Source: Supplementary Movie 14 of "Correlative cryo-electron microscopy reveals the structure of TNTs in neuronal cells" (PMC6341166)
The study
The authors combine fluorescence microscopy, cryo-electron tomography and FIB-SEM to study tunneling nanotubes (TNTs), long, thin membranous connections that run between cells without touching the substrate, in two cultured neuronal cell lines, mouse CAD and human SH-SY5Y.

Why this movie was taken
It belongs to the live-imaging part of the work, meant to test the function of the connections whose structure was examined by electron microscopy. Living human neuroblastoma SH-SY5Y cells are stained with fluorescent wheat-germ agglutinin (WGA, green), a lectin used here to show cell membranes and TNTs, and with MitoTracker (red), which labels mitochondria. No drug treatment is mentioned. It is a single two-colour panel; cells were kept at 37 °C with 5% CO2 and imaged with a 60× oil objective. According to the methods, z-stacks were taken every 20 to 30 s; the exact interval for this movie is not given and no clock is printed. Scale bar 10 µm.

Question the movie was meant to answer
What do the labelled mitochondria in and near the connection between the cells do over time?

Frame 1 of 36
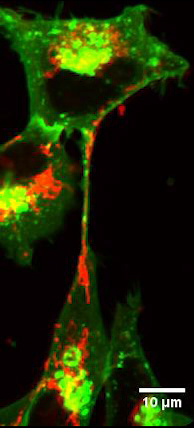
These SH-SY5Y neuroblastoma cells share a thin membranous bridge, and the experiment asks whether mitochondria travel along it and enter the cell at the other end. WGA binds sialic acid and N-acetylglucosamine on surface glycoproteins, so it outlines the plasma membrane; the bright vesicle clusters beside the unlabelled nuclei are probably endocytosed lectin in endosomes and lysosomes. MitoTracker shows mitochondria gathered around these clusters, as expected near a microtubule-organizing centre.

The upper cell and the tapered lower cell are joined by a bridge roughly 25 µm long, while the neighbour to the left touches the upper cell directly. Mitochondria already occupy the bridge: elongated ones line its upper root, MitoTracker signal continues along much of the shaft, and a dense group sits where it widens into the lower cell. WGA-positive puncta along the shaft are probably vesicles. The bridge is therefore wide enough for organelles, but one frame gives neither their direction nor their origin.

Electron microscopy in this study found that many TNTs are bundles of thinner, actin-filled tubes. Light microscopy cannot resolve that here, or show whether the bridge opens into both cells; its tapered lower end could also be a neurite-like process. Movement across either junction will be the informative event.

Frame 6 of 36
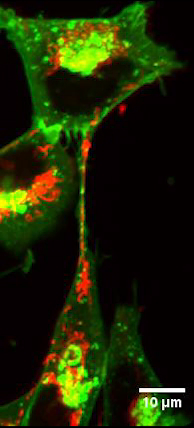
The bridge is already carrying vesicle-like cargo toward the lower cell, while its mitochondria rearrange at the two ends. The brightest WGA-positive punctum in the upper shaft moves about 4–5 µm down it over frames 3–6, in steady steps, and a second one follows at a similar pace. These are probably endocytic vesicles, moved by motors or by a flow along the bridge.

At the upper root, the elongated mitochondria draw into a compact cluster that is still at the neck, leaving a thinner MitoTracker trail along the shaft. At the lower end, the dense group becomes looser and more curled, and its upper end sinks a few micrometres into the widening. That looks like a slide into the lower cell body, but the boundary between bridge and cell is too gradual there to call it a crossing. Fission is possible but unresolved.

The surrounding cells are more dynamic. The left neighbour's thin lower margin fades until only a bright tip and a filopodium-like process show beyond it, probably because this lamella fluctuates, and thin strands now span the gap beneath the upper cell, probably retraction fibres. The bridge persists despite this remodelling.

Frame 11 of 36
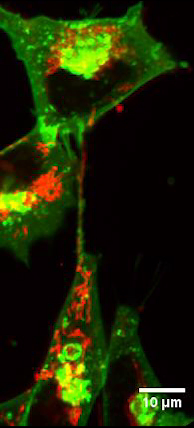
The bridge is now carrying mitochondria toward the lower cell, the first clear directional transport here. The compact cluster leaves the upper neck and moves about 5 µm down the shaft over frames 6–10, or about 1.3 µm per frame (roughly 40–65 nm/s if stacks are 20–30 s apart). A gap with only faint signal opens behind it, while the elongated mitochondrion at the upper cell's edge stays in place. WGA-positive puncta ahead of the cluster move the same way, slightly faster. Both cell margins hold still, so this is cargo movement within the bridge. Microtubule motors are a probable cause: in TNTs between PC12 cells, mitochondria ran along microtubules at up to about 80 nm/s (PMC4572865). Flow of the whole bridge content would look similar.

By frame 11 the shaft dims in both labels, so it has probably gone partly out of focus rather than lost its mitochondria.

Meanwhile the group at the base unpacks into separate filaments aligned with the lower cell's long axis, reaching several micrometres closer to the perinuclear mitochondria. No single mitochondrion has yet passed from neck to base. The lower cell also spreads a blunt membrane shoulder beside the bridge's insertion, making the junction more distinct.

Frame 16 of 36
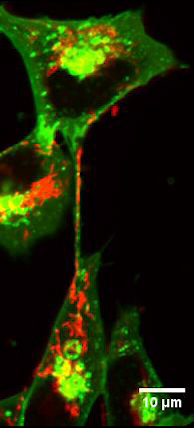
The mitochondria in the bridge are still advancing toward the lower cell. The shaft stays dim in both labels through frames 12 and 13, then both recover at frame 14, so focus rather than emptying explains the fading. MitoTracker now shows a slender streak from just below the root to mid-shaft. Its lower, leading part moves about 3 µm further down between frames 14 and 16, and lies beyond where the neck cluster was last seen at frame 10. The two are probably the same mitochondria, although the dim frames interrupt the track. A shorter piece follows just below the root, separate from the mitochondrion still at the upper cell's edge.

The bridge also straightens, while the strands at its root draw together into a membrane cone. Rising tension between the two cells probably does this, and could bring the shaft into focus.

In the lower cell, mitochondria fill the former gap above the ring-shaped WGA-positive compartment, probably an enlarged endosome, nearly joining the base and perinuclear groups. This fits inward movement in that cell too, but local rearrangement would look similar. No mitochondrion has yet been seen passing from one cell body to the other.

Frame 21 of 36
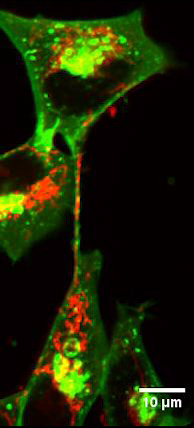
Directed transport continues in the bridge. The MitoTracker streak separates into a leading segment in mid-shaft and a trailing piece above it. The leading segment moves about 3 µm closer to the lower cell by frame 21, although the streak's upper end shifts only about as much as the membrane cone at the root. The shaft ahead of it holds only patchy signal, so the segment is easy to follow. A WGA-positive punctum in the lower shaft moves the same way, about 3 µm from frame 18, a little faster than the mitochondria.

In the lower cell, most mitochondria that had reached almost to the insertion shorten into a compact, tangled group several micrometres deeper, above the stationary ring-shaped compartment, while a small filament stays beside the insertion. Dynein-driven movement toward the cell centre would explain this, as would folding of the network. The lower cell's pool is now clearly separate from the advancing bridge mitochondria, with no handover yet.

Beside the insertion, the lower cell replaces its thin spike with a ruffle and then a rounded lobe, probably through actin turnover. The root strands continue merging, leaving a cleaner opening beside the cone, while the bridge stays taut and intact.

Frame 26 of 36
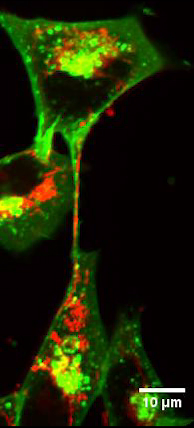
A vesicle now passes from the bridge into the lower cell, ahead of the mitochondria travelling behind it. The bright WGA-positive punctum that was just above the insertion at frame 21 moves about 5 µm in steady steps and lies some 3 µm past the lower cell's margin by frame 26. It comes from the shaft, though its start in the upper cell is not shown. Behind it the leading mitochondrial segment advances nearly 4 µm over the same frames, with a signal-poor gap still in front of it. The margin stays in place to within about 1 µm, so these advances are not the lower cell growing up around the shaft.

At the other end, faint MitoTracker signal appears inside the upper cell's membrane cone at frame 24, and by frame 26 a narrow streak there joins the top of the shaft. A further mitochondrion may be entering from the upper cell, although a focus change could also reveal one already present.

In the lower cell, a short filament persists beside the insertion and a thin strand links the shaft to the deeper group, which rounds into a compact tangle above the ring-shaped compartment. These mitochondria need not have travelled back toward the bridge.

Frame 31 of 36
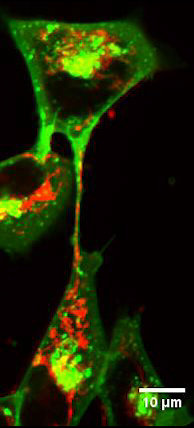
The leading mitochondrial segment now reaches the lower cell and begins to enter it. It moves about 5 µm further down the shaft over frames 27–31, and its front passes the cell's margin around frame 29 or 30. The margin itself stays still to within about 1 µm, so the mitochondria move relative to the cell. A short gap still separates them from those inside. A trailing piece in mid-shaft follows in the same direction, about 3–4 µm over the same frames, and the streak in the upper cone also slides toward the shaft. Mitochondria therefore travel as a procession, which is why the upper shaft keeps its signal.

The lower cell loosens its compact tangle into short, scattered pieces between the insertion and the ring-shaped compartment. Bidirectional motor movement probably spreads them; fission is possible but unresolved.

WGA-positive vesicles pass among these mitochondria. One punctum just inside the insertion at frame 27 may be the one beside the ring by frame 30, having moved roughly 10 µm inward. Dynein could carry an endosome that fast, but its identity between frames is uncertain.

Beside the insertion, the lower cell rounds its margin into a lobe, then extends a thin filopodium-like process.

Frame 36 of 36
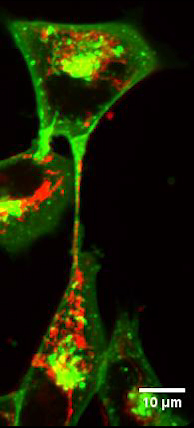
The lower cell takes in the leading mitochondrial segment, completing its passage down the bridge. The segment slides about 5 µm further over these frames: it is at the entrance by frame 33, meets the cell's own mitochondria by frame 34 and ends as a blunt, bright mass about 5 µm inside the margin by frame 36, while the lower shaft thins behind it. It has covered about 20 µm since frame 14, at about 1.1 µm per stack (roughly 35–55 nm/s at 20–30 s), probably by motor transport. Once it meets the resident mitochondria, the two can no longer be told apart with certainty.

More mitochondria follow. A trailing piece continues down the mid-shaft, and the streak in the upper cone slips a few micrometres further toward the shaft. The elongated mitochondrion at the upper cell's edge shortens into small pieces near the root without entering. The movie therefore supports delivery along the bridge, although which cell first owned these mitochondria remains unproven.

Deeper in the lower cell, mitochondria and WGA-positive vesicles rearrange around the ring-shaped compartment, which is hard to distinguish by frame 36. Beside the insertion, the filopodium-like process retracts and the lobe becomes a ragged ruffle, while the bridge stays intact.

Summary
Two SH-SY5Y cells stay joined by a taut membranous bridge, about 25 µm long, that carries mitochondria and vesicles toward the lower cell. No clock is printed; four frames are repeats, so the 32 distinct stacks would span roughly 10–16 minutes at 20–30 s each. Such bridges are known to be supported by actin, and their cargo is probably moved by motors, neither of which is labelled here.

Mitochondria first gather at the upper neck, then move down the shaft from about frame 6. The shaft dims in both labels in frames 11–13, through focus, and from frame 14 a leading segment can be followed until it enters the lower cell in frames 30–36, at about 1.1 µm per stack. Trailing pieces follow it. WGA-positive puncta move the same way, slightly faster, and one passes from the shaft into the lower cell in frames 21–26. Meanwhile the lower cell's own mitochondria shift inward and rearrange, the upper cell retracts its corners, and strands at the root merge into a cone, consistent with rising tension.

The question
The mitochondria travel along the bridge in one direction, toward the lower cell, and enter it. The leading segment covers about 20 µm between frames 14 and 36, roughly 35–55 nm/s, while the margins at the bridge's two ends stay nearly still. This is within the range reported for TNTs between PC12 cells, where mitochondria moved along microtubules at up to about 80 nm/s (PMC4572865).

It is probably the cluster that left the upper neck in frames 6–10, but the dim frames interrupt that track. Complete transfer between cells is therefore likely but not proven. A new streak in the upper cell's cone from frames 24–26 suggests further supply, though focus could reveal one already there. The tapered bridge might also be a process of the lower cell returning its own mitochondria, since both cells carry the same dyes and open continuity at either end is not resolved. Flow of the whole bridge content, rather than motors, is also possible. Differently labelled mitochondria in the two cells would settle the origin.

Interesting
The lower cell's ring-shaped WGA-positive compartment appears to enclose MitoTracker signal in some frames (such as 11) and is hard to distinguish by frame 36. It could be an endolysosome degrading a mitochondrion; my confidence is low, since mitochondria may lie above or below it. LAMP1 and LC3 markers with a mitophagy reporter such as mt-Keima would test this.

A MitoTracker-positive body sits just outside the upper cell and stays near its edge as the cell reshapes. It could be an expelled mitochondrion held by an unseen fibre, or adherent debris; confidence is low. An outer-membrane mitochondrial marker with electron microscopy would distinguish them.

The root strands merge into a cone by frames 21–26, and the bridge has straightened by frame 16. I am fairly confident of the merging, but less that tension or membrane zippering drives it. Myosin II inhibition or laser cutting, with actin imaging, could test this and whether tension affects mitochondrial entry.

